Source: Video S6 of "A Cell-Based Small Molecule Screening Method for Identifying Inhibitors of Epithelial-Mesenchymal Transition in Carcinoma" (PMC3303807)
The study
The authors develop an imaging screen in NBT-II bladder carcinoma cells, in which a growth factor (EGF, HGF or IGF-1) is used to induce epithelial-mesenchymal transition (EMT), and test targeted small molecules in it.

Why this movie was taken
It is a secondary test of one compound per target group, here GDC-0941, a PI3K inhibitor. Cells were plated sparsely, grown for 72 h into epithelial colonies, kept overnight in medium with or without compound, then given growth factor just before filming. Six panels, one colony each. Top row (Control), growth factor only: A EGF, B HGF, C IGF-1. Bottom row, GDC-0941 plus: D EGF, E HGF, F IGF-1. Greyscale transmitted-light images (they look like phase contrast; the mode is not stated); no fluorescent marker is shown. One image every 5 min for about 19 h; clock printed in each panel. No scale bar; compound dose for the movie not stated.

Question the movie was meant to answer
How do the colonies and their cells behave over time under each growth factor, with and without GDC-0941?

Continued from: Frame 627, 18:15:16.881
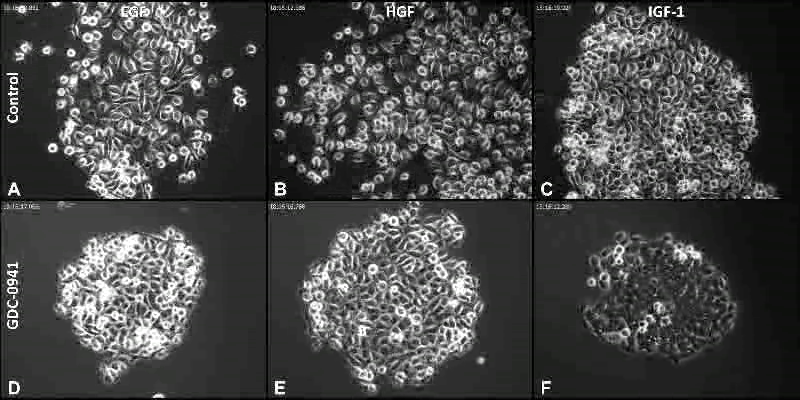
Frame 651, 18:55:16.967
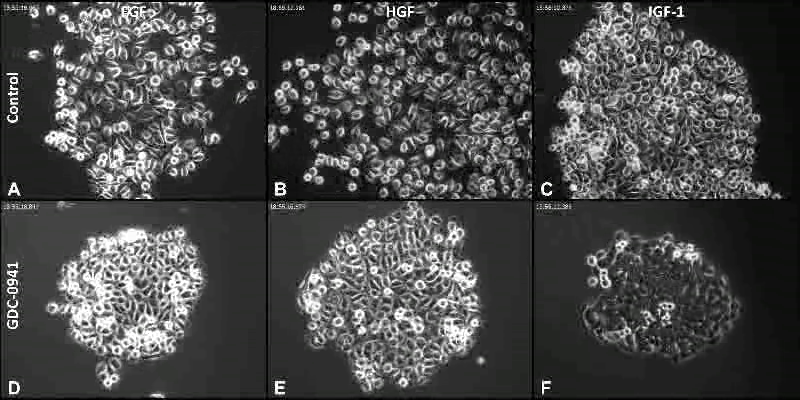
HGF now loosens its control colony almost throughout. The lower notch fills by about 18:30, but the surrounding cells space out, and by 18:55 mostly separate ovals and rounded cells extend from the flank into the centre, with a short row still in contact low on that flank. Weakened junctions probably now outnumber those re-forming. EGF likewise thins its colony's interior, and a loose group of rounded cells gathers beyond one flank from about 18:50, while on the other a few separate escapees remain in view. The IGF-1 sheet stays continuous, with more rounded rim cells.

With GDC-0941, the EGF colony's knob narrows at its base and by 18:55 barely touches the rim, and a rounded cell juts from another side; inner cells flatten. The inhibited HGF colony spreads into clearer, mostly shared outlines. The inhibited IGF-1 colony stays closed and now covers about 1.4 times its starting area, against about 1.8 times for the inhibited EGF colony and 2.2 for the inhibited HGF colony. After nearly 19 h, PI3K inhibition has strongly limited scattering under EGF and HGF, without stopping shape change, local protrusion or colony enlargement. IGF-1's control effect was mainly spreading and reshaping, which the inhibitor also limited.

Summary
NBT-II colonies hold together through adhesive junctions, which growth factor receptors are known to weaken through Ras–ERK and PI3K–Akt signalling while promoting motility. EGF acted first: its cells lengthened by about 1:10, the rim was ragged by 2:25, and cells repeatedly left, met and re-formed chains from about 7:35 onward, on both flanks from about 14:00. HGF acted later. Its polygonal sheet became lobed from 3:15 and broke up after 5:40, then advanced as a mass while one flank scattered from 10:45. Its interior opened (13:10), closed (14:15) and was widely spaced by 18:55. IGF-1 made cells alternate between narrow and polygonal shapes as their colony spread, but it stayed largely continuous. With GDC-0941 all three colonies stayed cohesive yet enlarged: to about 1.8 times the starting area under EGF, 2.2 under HGF and 1.4 under IGF-1, against at least 2.2 to 2.4 in controls that outgrew the field. Dispersal probably reflects traction outpacing junction re-formation, with PI3K supporting escape; neither was measured.

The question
The movie answers partly. It clearly describes these six colonies: between 0:00 and 18:55, EGF and HGF turn compact controls into loosely spaced cells with escapees, whereas IGF-1 mainly causes spreading and reshaping. GDC-0941 strongly limits scattering under EGF and HGF (compare 13:10, 16:25 and 18:55), but local protrusion, brief detachment of single cells and enlargement persist; under HGF, area kept close to the control for the first 8 h. Under IGF-1 it limits spreading; there was little scattering to block. With one colony per condition, no colony without growth factor and no measured PI3K activity, general potency and mechanism remain open. Colonies do vary: the IGF-1 controls in the authors' MEK- and ALK5-inhibitor movies end visibly looser than this one. Focus drift in the inhibited EGF and HGF colonies before about 4:20 hides early shape change. Without markers, scattering cannot be equated with full EMT.

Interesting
1. Dispersal is reversible, though not for every cell. EGF escapees relink (13:10, 16:55) and HGF gaps refill (14:15), so adhesion probably persists in motile cells, while one EGF cell freed by 14:30 kept moving away. I am confident of the regrouping, less of its cause. Live E-cadherin imaging with single-cell tracking, with and without blocking antibody, would test this.

2. One HGF colony scatters at a flank while its opposite front advances densely (11:15–12:20). Local differences in junction strength, MET activity or density could explain this. The pattern is clear in this colony, but whether it is general is unknown. Traction-force microscopy with junction and ERK reporters across many colonies could separate these explanations.

3. Enlargement and scattering come apart. The inhibited HGF colony more than doubles in area almost without escape, and the inhibited IGF-1 colony enlarges least. Dispersal under HGF needs both MAPK and PI3K in other epithelia, while PI3K matters less for HGF-driven cell division [PMC5344233], so growth may explain part of the enlargement. ERK alone is unlikely to drive it: in the authors' MEK-inhibitor movie the HGF colony also nearly doubles, with its cells still polygonal. The difference is clear, but the explanation is tentative, since starting colonies differed. Nuclear counts, EdU and death markers, phospho-Akt/ERK measurements and combined MEK and PI3K inhibition would test it.

